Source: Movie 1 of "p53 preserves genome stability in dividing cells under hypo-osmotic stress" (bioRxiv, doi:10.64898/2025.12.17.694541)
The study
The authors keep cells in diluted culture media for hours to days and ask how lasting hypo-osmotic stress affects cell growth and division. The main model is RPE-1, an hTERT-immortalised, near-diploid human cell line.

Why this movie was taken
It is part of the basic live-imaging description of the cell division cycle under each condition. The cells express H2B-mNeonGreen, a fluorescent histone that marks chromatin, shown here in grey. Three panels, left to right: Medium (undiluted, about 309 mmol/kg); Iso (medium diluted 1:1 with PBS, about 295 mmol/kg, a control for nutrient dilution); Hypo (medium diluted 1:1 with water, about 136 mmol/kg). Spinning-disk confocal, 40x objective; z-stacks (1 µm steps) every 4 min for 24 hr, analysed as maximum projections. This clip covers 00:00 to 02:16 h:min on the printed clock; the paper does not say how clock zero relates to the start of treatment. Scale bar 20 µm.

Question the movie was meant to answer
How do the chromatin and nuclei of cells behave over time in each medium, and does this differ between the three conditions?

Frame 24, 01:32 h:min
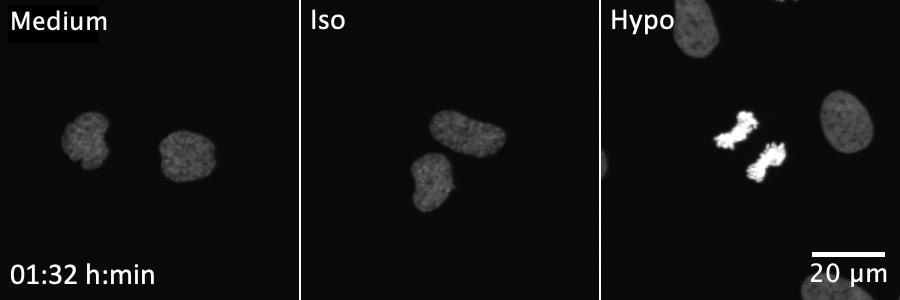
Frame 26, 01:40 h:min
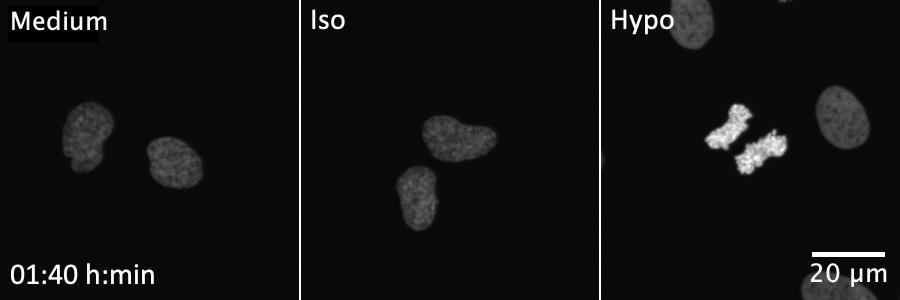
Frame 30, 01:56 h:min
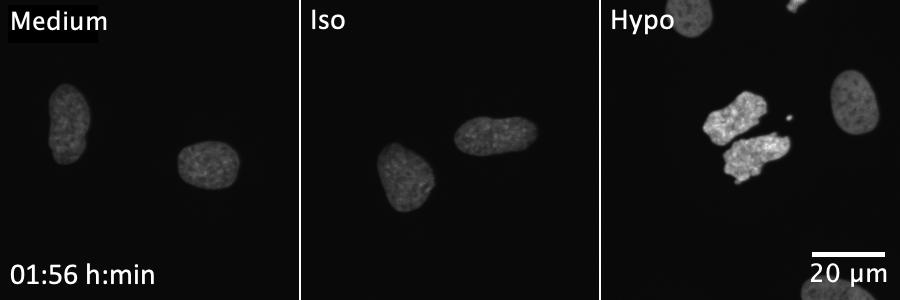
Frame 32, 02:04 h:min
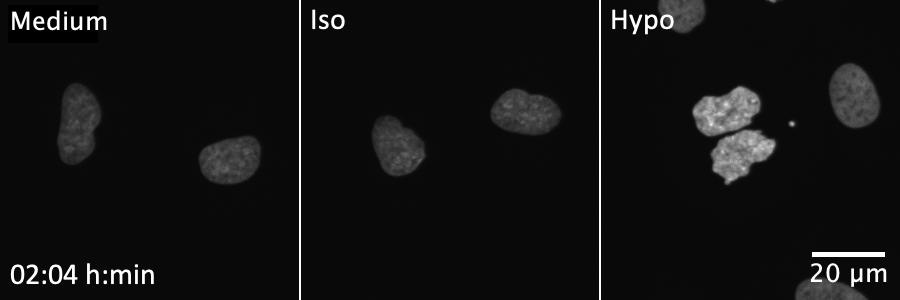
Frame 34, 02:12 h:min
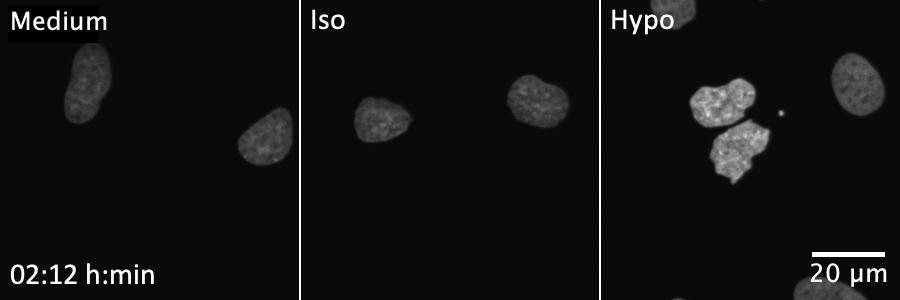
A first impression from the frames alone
The Hypo pair may share one cytoplasm: short separation and closely apposed nuclei fit failed or regressed cytokinesis. Seen: the sets stay about 11-13 µm apart from 01:24 to 02:12. As they grow, their facing edges come within roughly 1-2 µm and stay there for more than 20 min, with no interval in which the nuclei move apart. Inference: besides poor respreading or late abscission, the furrow may have failed or regressed and left one binucleate cell. A gap this small leaves little room for two cortices, although one nucleus could lie over an edge of the other cell. Iso nuclei also sat close for more than 30 min before separating, so proximity alone is not proof.

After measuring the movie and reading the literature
Close sister nuclei are probably two cells
In one cell dividing in diluted medium the two new nuclei sit about a micrometre apart for some 20 minutes, but another such cell in the same paper does this with a visible boundary between its nuclei and then splits widely, so closeness alone does not show that division failed.

The tests that would decide this cell's fate, a membrane marker or its later hours, are not in the released data. What can be tested is whether close sister nuclei imply a shared cytoplasm. They do not.

The geometry is real, in one cell. From anaphase at 01:20 the two chromosome sets stay 10.8-14.1 µm apart, and as the nuclei swell their facing edges close to 0.5-0.9 µm between 01:56 and 02:12. One part of the claim is wrong: the centres do move apart, from 10.8 µm at 01:44 to 14.1 at 02:16, partly by rotation, although the edge gap scarcely reopens. The single Iso pair was similarly close until 48 min after anaphase and parted at 52 min; the Medium pair never came close. The Hypo clip ends at 56 min, when Hypo is still the closest of the three. With one pair per medium this cannot show an effect of osmolality.

The useful test comes from Hypo movies in which cell edges are visible. In Movie 5 (1 of 1 division) a cell furrows, rounds into two, and for 20-70 min afterwards has nuclei 11.6-13.5 µm apart with edges 1.3-2 µm apart or merged in the mask. A bright boundary is visible between them from 31:00, though not obviously before; the cells then separate to 34 µm. In Movie 3, 3 of 3 first divisions give two cells. One pair later has touching nuclei and is then seen as two bodies joined by a thin bridge; another pair parted promptly. Four second-round divisions look consistent but less clear. So 4 of 4 clear and 8 of 8 Hypo divisions gave separate cells. This still permits a failure rate up to about 30%, and none of the eight is known to have had a lagging chromosome like this cell's.

Movie 1 offers one faint clue: cytoplasmic haze narrows to about 5 µm at the equator by 01:28 against 17-19 µm over the sets. It hinges on one grey level, control cells can look pinched at a stricter threshold, and it cannot rule out later regression.

The paper prints this cell in Figure 1A, labelling only a lagging chromosome and a micronucleus. It has no cytokinesis category, and my text searches found no mention of binucleate or tetraploid cells. Supplementary Figure 6 counts 67 dividing Hypo cells as 134 daughters, but by nuclei. That close nuclei can mimic a binucleate cell is described in fibroblasts.

Best judgement (inference): two cells, about 85% likely. Regression in this one cell is possible but has no positive support; mechanism and osmotic cause are untested.

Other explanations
A. Furrow ingressed, then regressed, binucleate cell: about 12%. For: still close at the end of the clip; a lagging chromosome, which can promote regression if trapped in the cleavage plane (established knowledge). Against: no visible chromatin bridge after anaphase; the micronucleus lies to the side; 0 of 8 Hypo divisions in Movies 3 and 5 failed. B. Furrow never ingressed: about 3%. Against: haze narrows at the equator (weak). C. Two cells, but separation or abscission slower in Hypo: compatible with the best explanation, perhaps 40%; the 56-min comparison points this way but rests on 1 pair per medium, and Movie 3 has a Hypo pair that parted quickly. D. Overlap in projection exaggerates closeness: cannot be excluded, since no z-planes are given.

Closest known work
Nearest, PMC5823655 (opened at passages): human fibroblasts halted late in cytokinesis have two closely located nuclei that look as if regressed, yet separate later by migration; true binucleates move as one unit. Same: close nuclei do not establish regression. Differs: detachment and replating, not osmolality. PMC11090133 (opened at passages): late furrow regression in hepatocyte organoids, shown with a membrane marker; the evidence rival A would need. PMC5680555 (listing only): cytokinesis failure in ARPE-19 under oxidised photoreceptor segments. Searches on hypotonic stress with cytokinesis failure or multinucleation returned no direct report. Left as new: nothing shown; only the untested idea in novel_case.

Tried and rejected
Averaging frames 26-35 to find a cell outline: only a broad glow, no boundary, so Movie 1 is uninformative after 01:32. Haze widths change strongly with one grey level (Hypo 01:28 equator 5.2 µm at 10.5, 0.3 at 11.5; Medium 22 at 9.5, 4.4 at 10.5; Iso 20 then 0), so the controls can look pinched too and the test has little weight. Automated masks in Movie 4 (Iso) were unreliable in many frames and are not used. Movies 2-6 were viewed on sampled frames for a division giving one cell with two nuclei: none seen, but late crowded patterns could hide one.

